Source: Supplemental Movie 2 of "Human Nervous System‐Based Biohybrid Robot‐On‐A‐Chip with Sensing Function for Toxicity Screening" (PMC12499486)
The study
The authors build a chip that joins an eye assembloid (retinal organoids attached to a thalamic organoid wrapped in gold nanomesh), a cerebral organoid, a motor neuron spheroid and a muscle bundle on a polymer substrate. Organoids are made from human iPSCs. They test how the muscle responds when the eye assembloid is lit, and after hydroxychloroquine (HCQ), a retinal toxicant.

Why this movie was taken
It belongs to the recordings of muscle bundle movement, filmed through a microscope as a single panel with no fluorescent marker described. The file is supplied as the toxicity test (100 µM HCQ in the main text), but the first frame is labelled "without light stimulation", so it may instead be, or may include, the comparison without and with light. The last frame has no label. The paper measures movement at the edge of a flexible Ecoflex pillar; whether the boundary in view is that pillar or the muscle is not stated. The text gives 30 s recordings before and after light; no clock or scale bar is visible in the frames supplied.

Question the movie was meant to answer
Does the movement in view differ between the conditions filmed, and if so how?

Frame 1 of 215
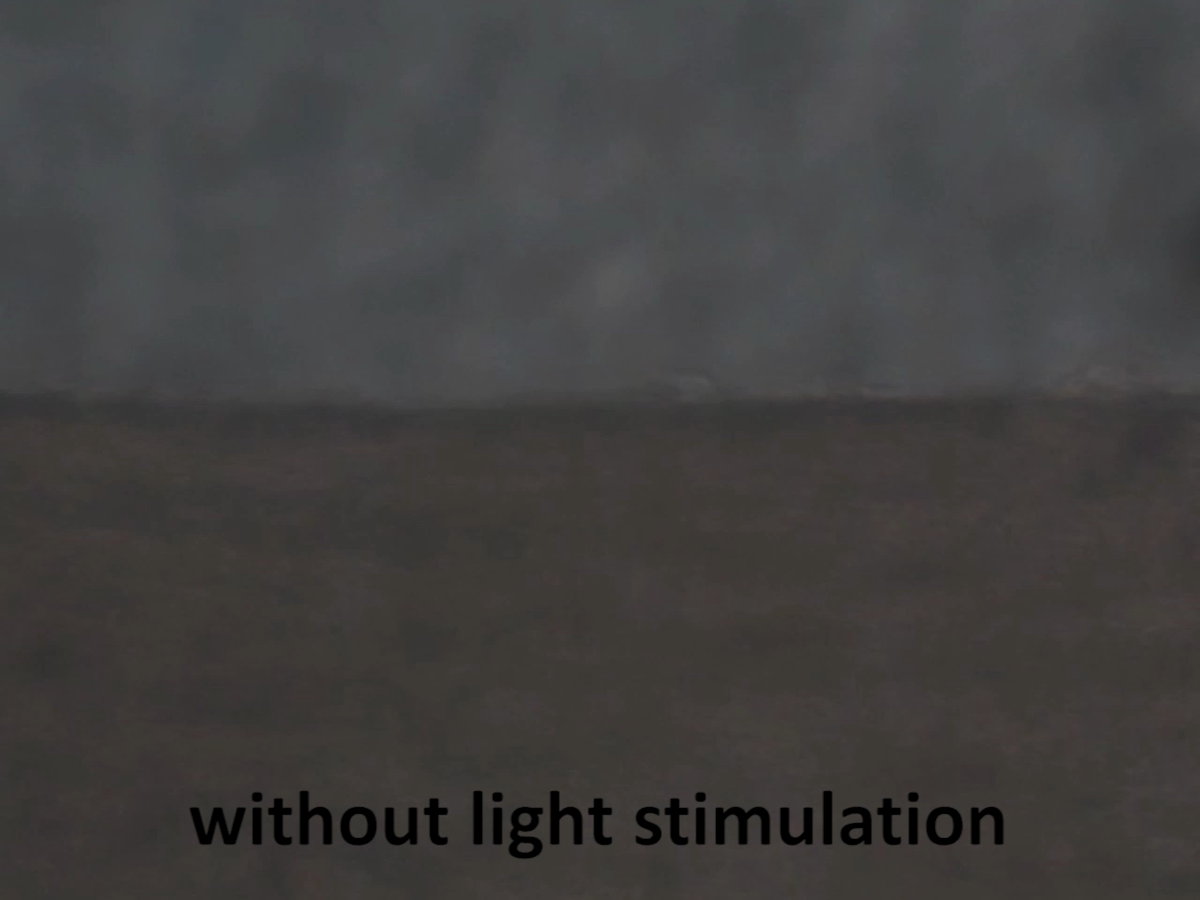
The system is a chain of human iPSC-derived tissues built to carry a light signal to a muscle. In a working retina, light closes photoreceptor channels and reduces their glutamate release, and the retinal circuit turns that change into ganglion cell spikes. Here those spikes should pass through the thalamic and cerebral organoids to the motor neuron spheroid, whose acetylcholine release would make the muscle fibres depolarise, release calcium and shorten. A muscle bundle anchored to a soft pillar pulls on it, so movement of an edge can report the output of the whole chain. HCQ, which accumulates in lysosomes and harms the retina, would be expected to weaken the chain at its input, although it could also act directly on neurons or muscle.

The label places the system in its unstimulated baseline, when photoreceptors should be in their dark state and any contraction would have to arise spontaneously or from ongoing neural activity. One nearly straight boundary crosses the view, with faint streaks running along it on the darker side; these could be aligned muscle fibres, but the edge could equally be the pillar. A single frame cannot tell relaxed from contracted muscle, so it serves only as the reference position, and it does not reveal whether HCQ is present.

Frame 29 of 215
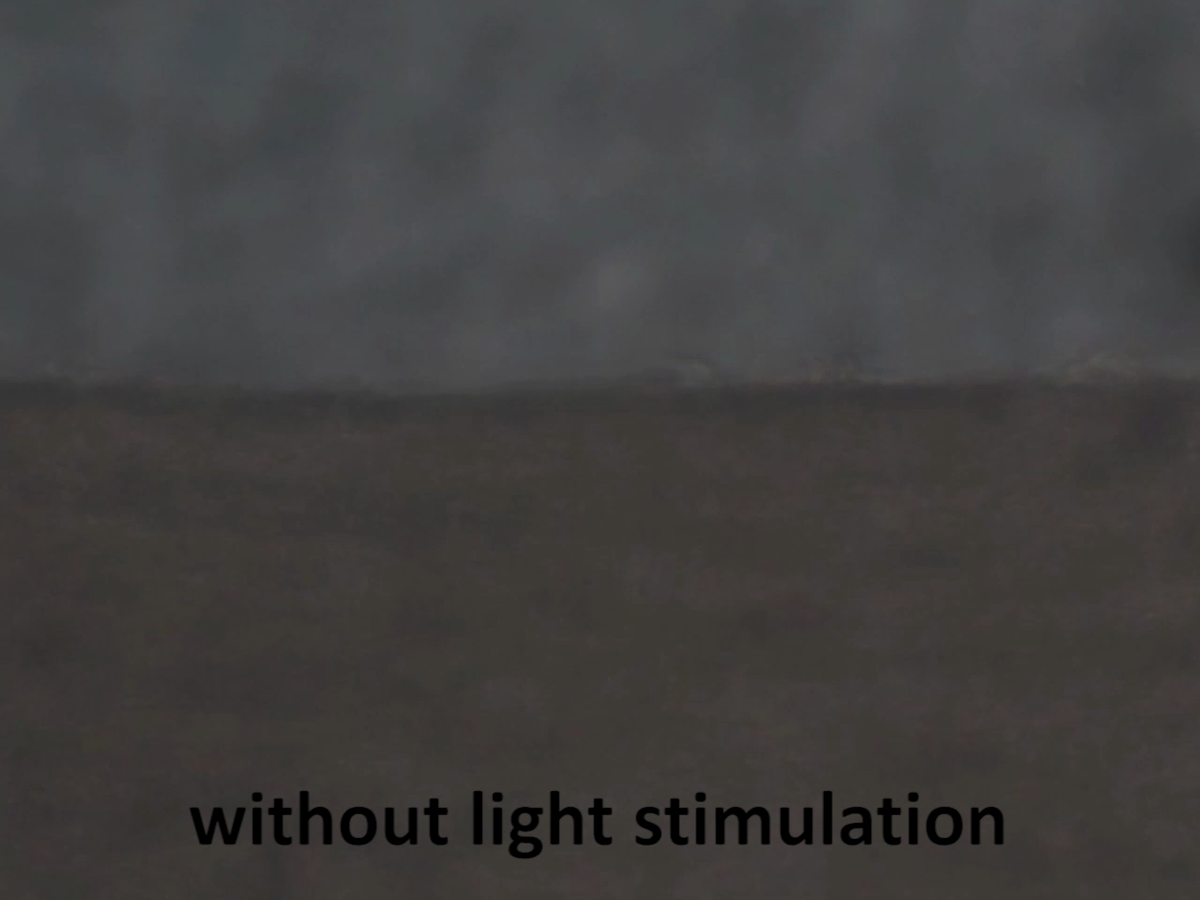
The system moves repeatedly without the light stimulus, so the baseline is far from motionless. The edge jumps outward by frame 5, swings inward by frame 14, moves outward again at frames 21 to 23 and inward at frames 24 and 27. It then makes the largest step so far, outward to frame 29, by a little under 2% of the field height. The edge mostly keeps its shape and the streaked material behind it travels by nearly the same amount, so the whole body is displaced rather than bulging at one spot.

Spontaneous twitching is a plausible source. Myotubes grown with neurons from human pluripotent cells contract spontaneously (PMC4672046), and primary human myotubes, usually silent alone, begin to contract once motor neurons innervate them (PMC7909653), so no visual signal is needed. The blurred background stays in place, which argues against a simple camera shift, unless those patches lie in the optics. Frequent reversals with no clear resting phase would also suit vibration or flow of medium. Any light response must be judged against this motion.

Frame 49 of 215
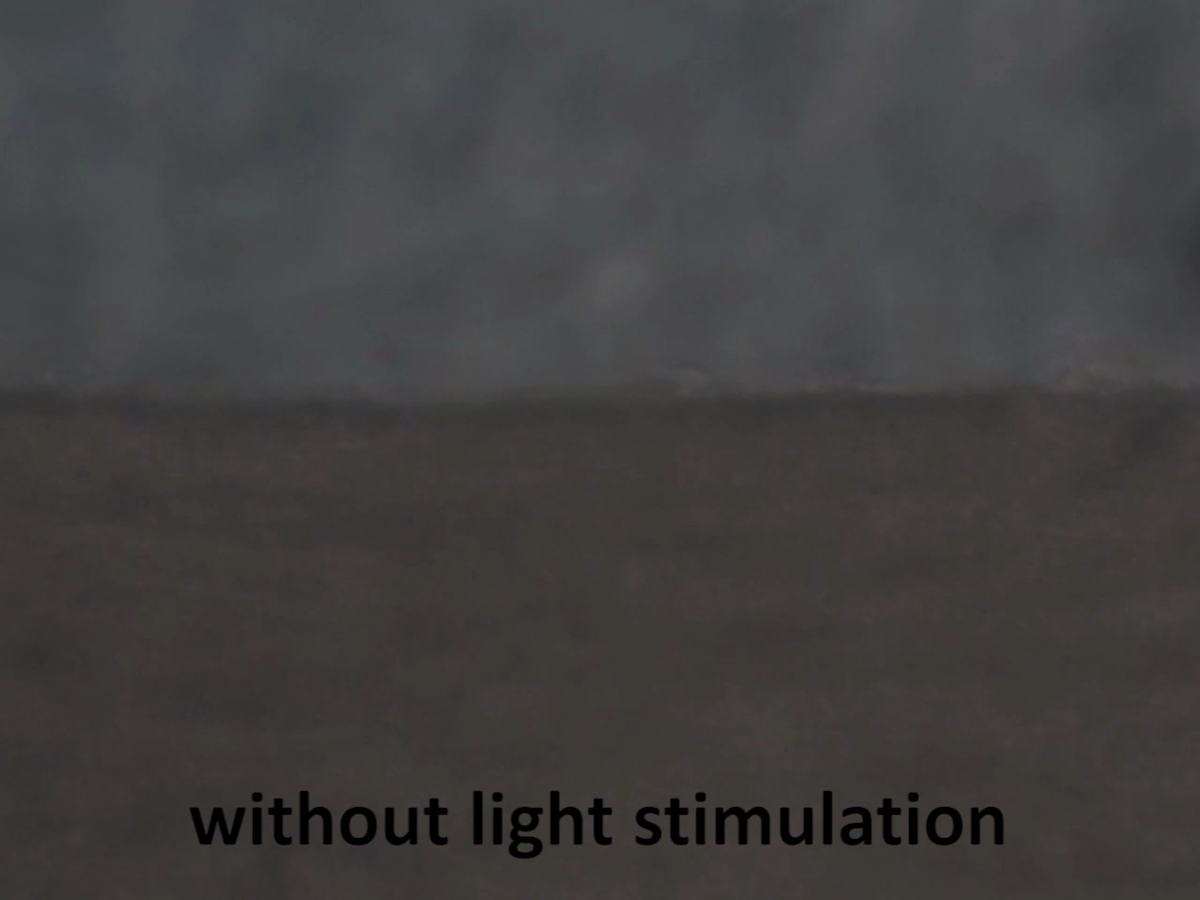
The unstimulated system keeps swinging to and fro. The displacement seen at frame 29 is reversed by frame 31, and the body goes outward again at frame 34, inward at frame 38, outward at frames 41 and 42, slightly outward at frame 44, and then stays near its middle position through frame 49. The three outward moves are similar in size, and the body still travels nearly as a unit while the out-of-focus background stays put.

A spontaneous twitch could produce each swing: calcium release shortens some myotubes, then calcium is pumped back into the sarcoplasmic reticulum and the stretched tissue or soft pillar recoils. The similar sizes suggest a repeatable source, but do not distinguish muscle-intrinsic firing from ongoing motor neuron activity. The edge also passes inward beyond its middle position, as a vibrating elastic support would. The outward moves are 5 and 7 frames apart and the body then quietens, so no steady beat is evident. A light effect would have to appear as a change in the size, frequency or kind of these swings.

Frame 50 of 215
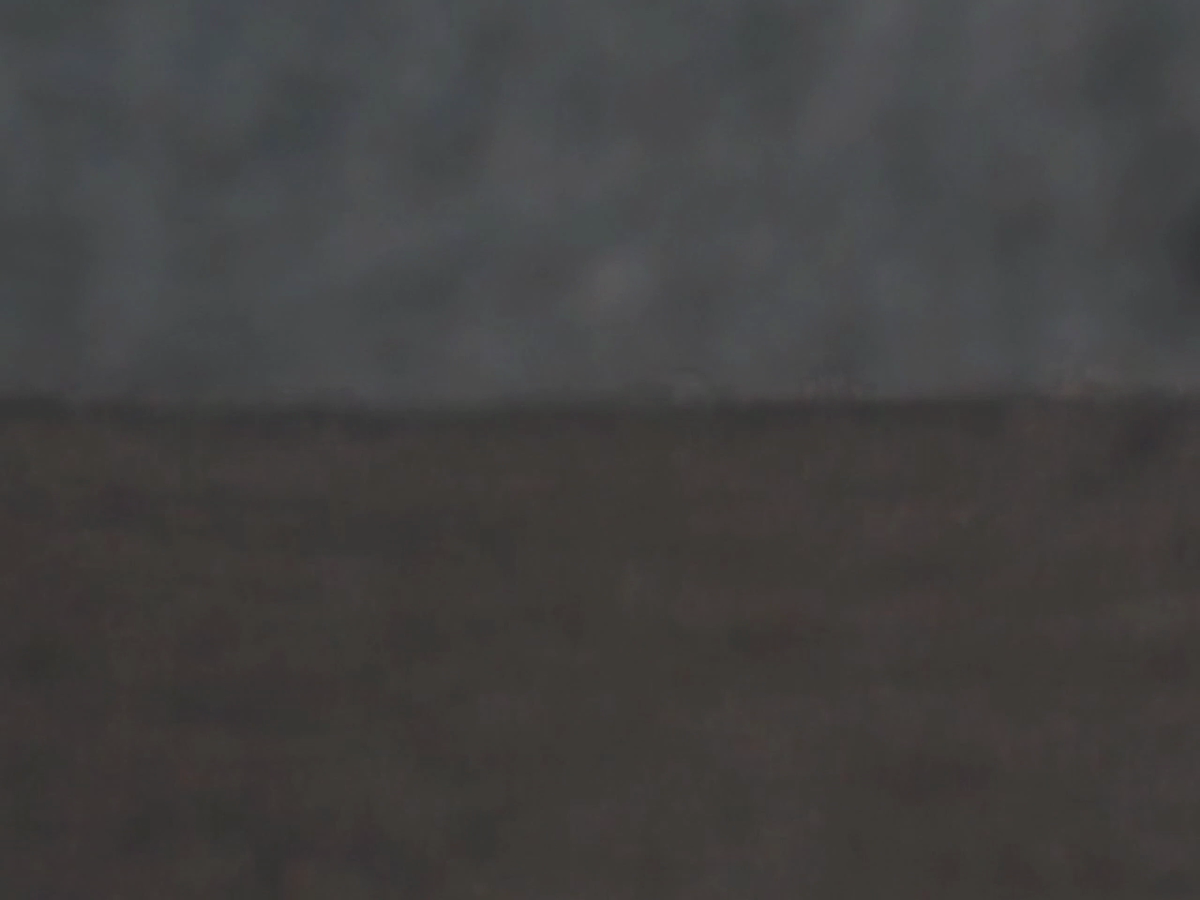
The system shows no clear new contraction here. Between these two consecutive frames the body shifts slightly toward its darker side, with the edge and the faint texture beneath it moving together while the blurred background holds its place. The shift is no larger than an ordinary step of the ongoing unlit motion, so it needs no new event in the muscle; a slight change in tension, recoil of the soft support or vibration could all produce it.

The "without light stimulation" label disappears at this frame. In the paper's other movie the same label also lasts 49 frames and vanishes while the same shot continues, so a timed caption is the likeliest reason here too, rather than a change in stimulus. No "with light" label replaces it and the view does not visibly brighten, so neither light onset nor a retinal response can be inferred. The unlit recording probably continues, although its condition is now unlabelled.

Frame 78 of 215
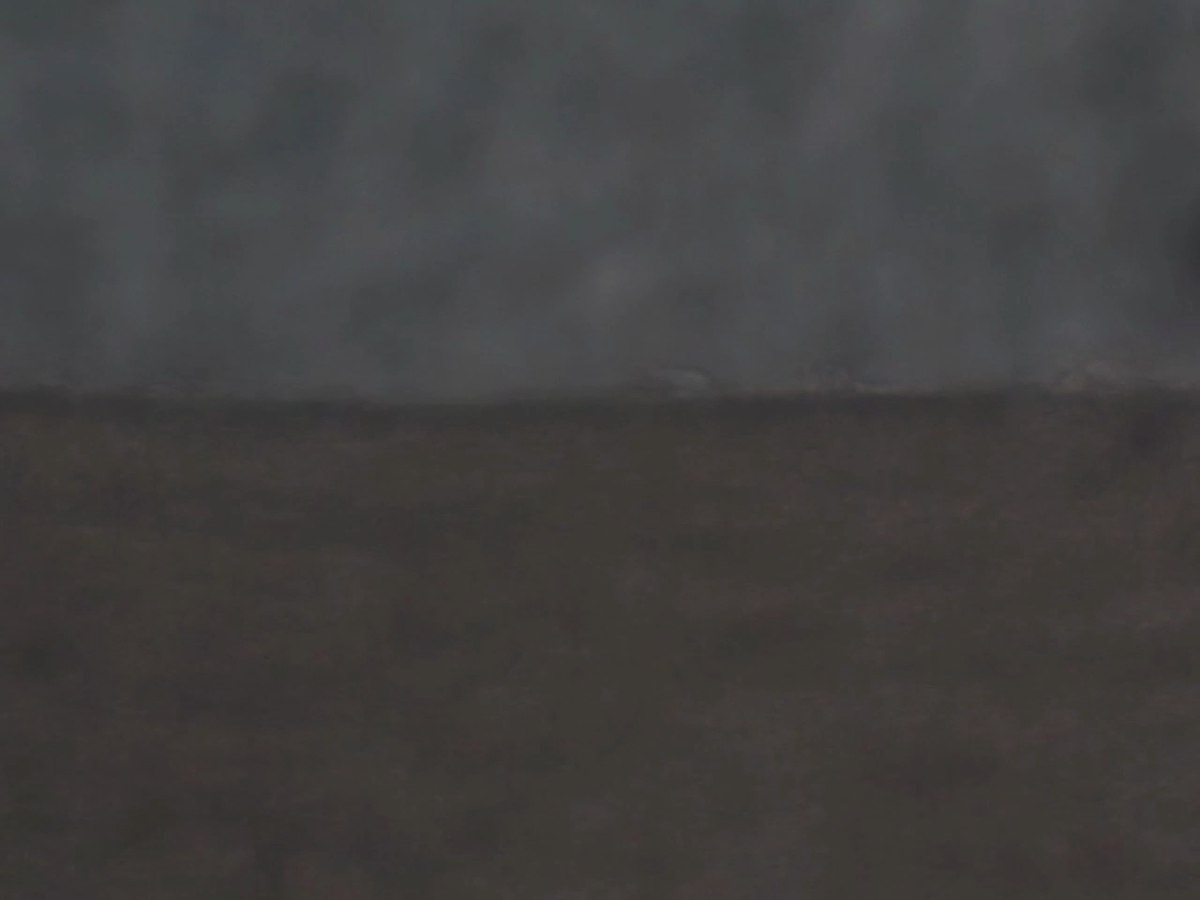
The system is quieter through this interval than in the labelled baseline, although it does not stop moving. The edge shifts inward at frame 56, goes outward by frame 61 and remains displaced outward to frame 69, returns inward at frame 70, and then stays near its middle position through frame 78, apart from a small outward move at frame 76. The whole range is about two thirds of the labelled range. The texture moves with the edge while the blurred background stays put.

If muscle is the source, its myotubes are probably between stronger synchronous twitches, and the outward position lasting several frames could be weak, sustained tension from fibres active out of step. A passive shift of the soft support could look the same. The quiet spell means that the vigour of unlit motion varies, so a difference between two short stretches need not have a cause in the stimulus. Nothing here looks like a stronger, light-driven contraction, but the condition is unlabelled, so this is not evidence of a failed light response or of HCQ toxicity.

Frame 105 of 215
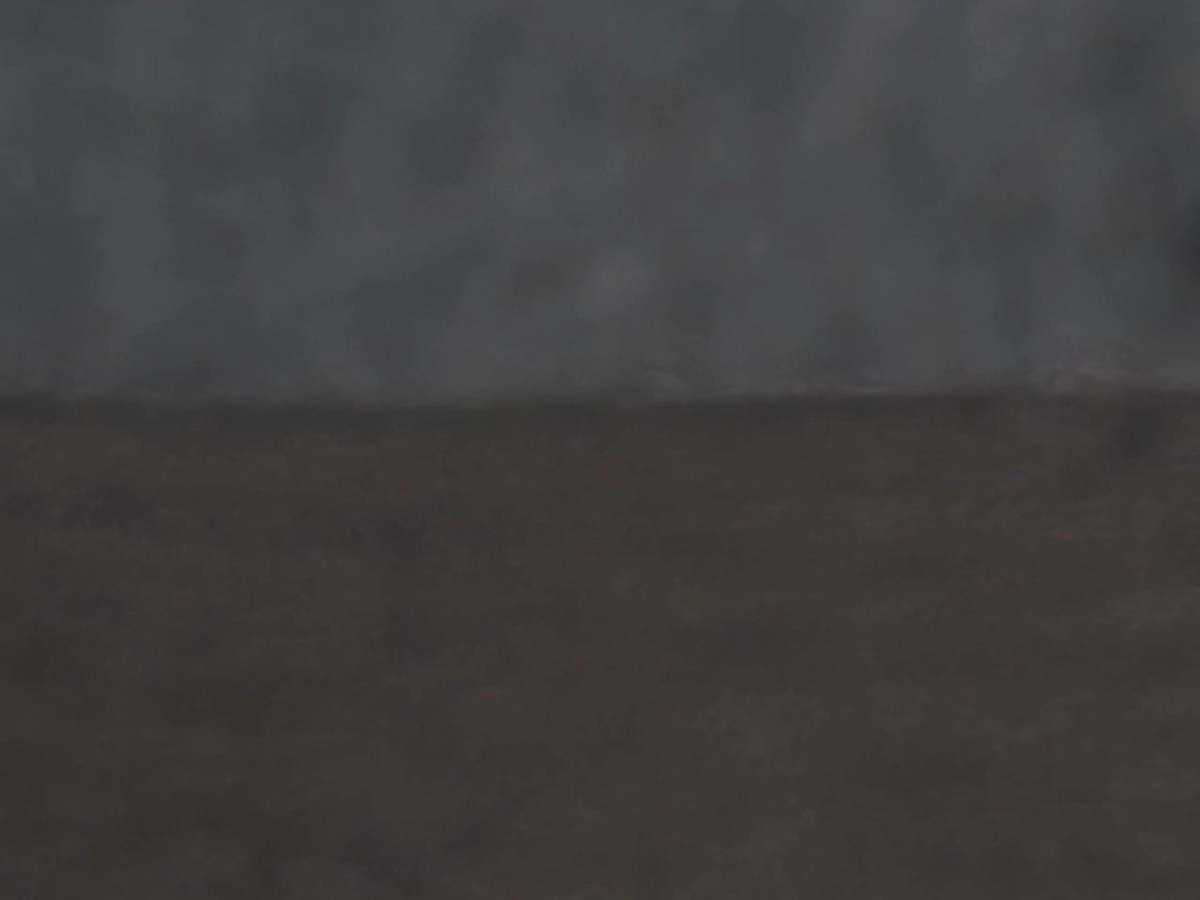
The body resumes vigorous unlit motion and then makes a different kind of movement. The edge goes outward at frame 82, back at frame 84, outward to its peak at frame 87, inward at frame 89, and outward again at frames 90, 93 and 99, before swinging inward by frame 104. Reversals between neighbouring images are too quick for one excursion with a slow relaxation. Repeated brief twitches of the myotubes or vibration of the support would fit better.

At frame 104 both the body and the background dim by a little under 2% within one frame. At frame 105 the projections on the edge jump toward one end of the body while the edge tilts and the background stays put. No earlier frame shows such a lengthwise jerk. It is uneven, larger at the middle of the view than at either side, so the body deforms or rotates as it moves. A fibre contraction pulling along the bundle could do this, as could a brief pull on the support. The dimming may be an exposure change, a join or a change in lighting; no label says which.

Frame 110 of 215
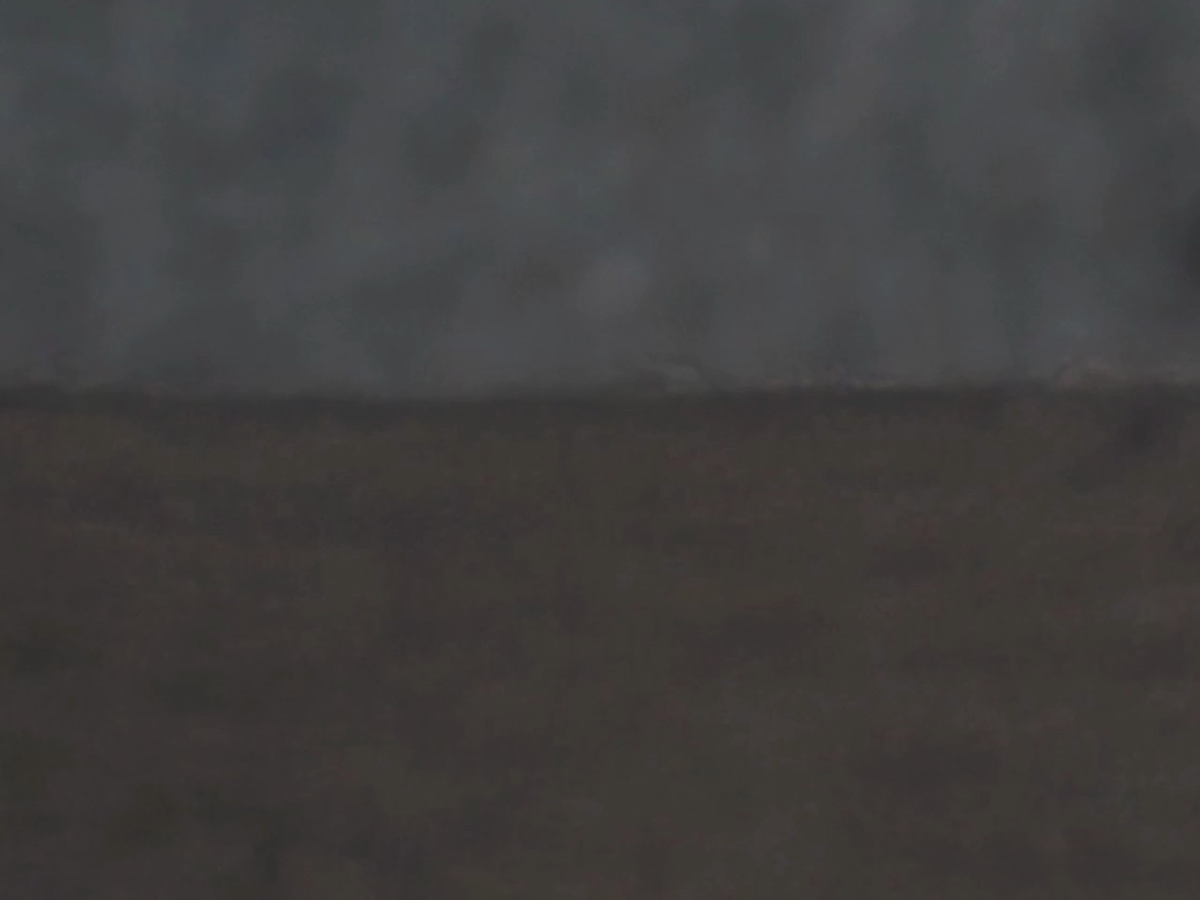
The body recovers from the lengthwise jerk and returns to its ordinary side-to-side motion. By frame 107 the projections on the edge are back in place along the body and the edge has moved a little outward; it stays there through frame 109 and moves further outward at frame 110, while the background holds its place. The total outward travel is about half the largest unlit swing, so it does not stand out from the baseline.

Recovery by frame 107 shows that the jerk was a brief displacement, not a lasting slip of the preparation. If muscle made it, calcium was cleared and the tissue or soft support recoiled quickly; a short mechanical pull would recover in the same way. The outward drift afterwards could be weak myotube tension or vibration. The slight dimming that came in at frame 104 persists, so that change was not a flicker, but nothing identifies it as a stimulus. Neither a light response nor an HCQ effect can be read here.

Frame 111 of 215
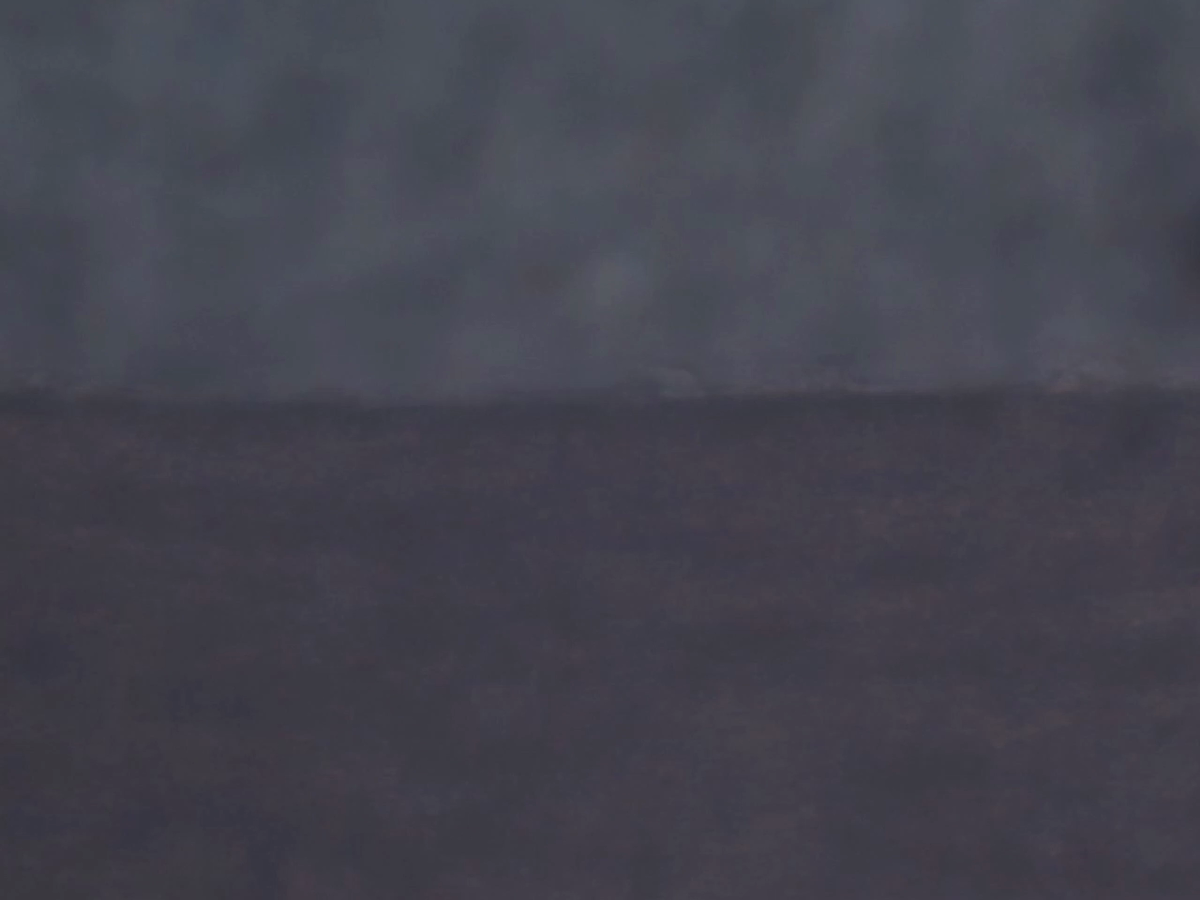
The light reaching the tissue may have changed here, which makes this the clearest candidate for stimulus onset so far, larger than the slight dimming at frame 104. The whole view brightens within one frame, mostly at shorter wavelengths, both over the body and over the blurred background. Stray light from stimulation of the eye assembloid would fit, but so would a camera adjustment or a join between recordings, and no label settles it.

The field itself is unchanged: the background patches keep their positions and the same projections line the edge, so any join is between recordings of the same place. The body sits slightly further toward its darker side than at frame 110, by about one ordinary step of the baseline motion. In a continuous recording that is unremarkable wavering or recoil; across a join it would mean nothing.

A light response would need phototransduction and several synaptic steps before the muscle shortened, so this inward step is not evidence of one. Later movement is the useful test.

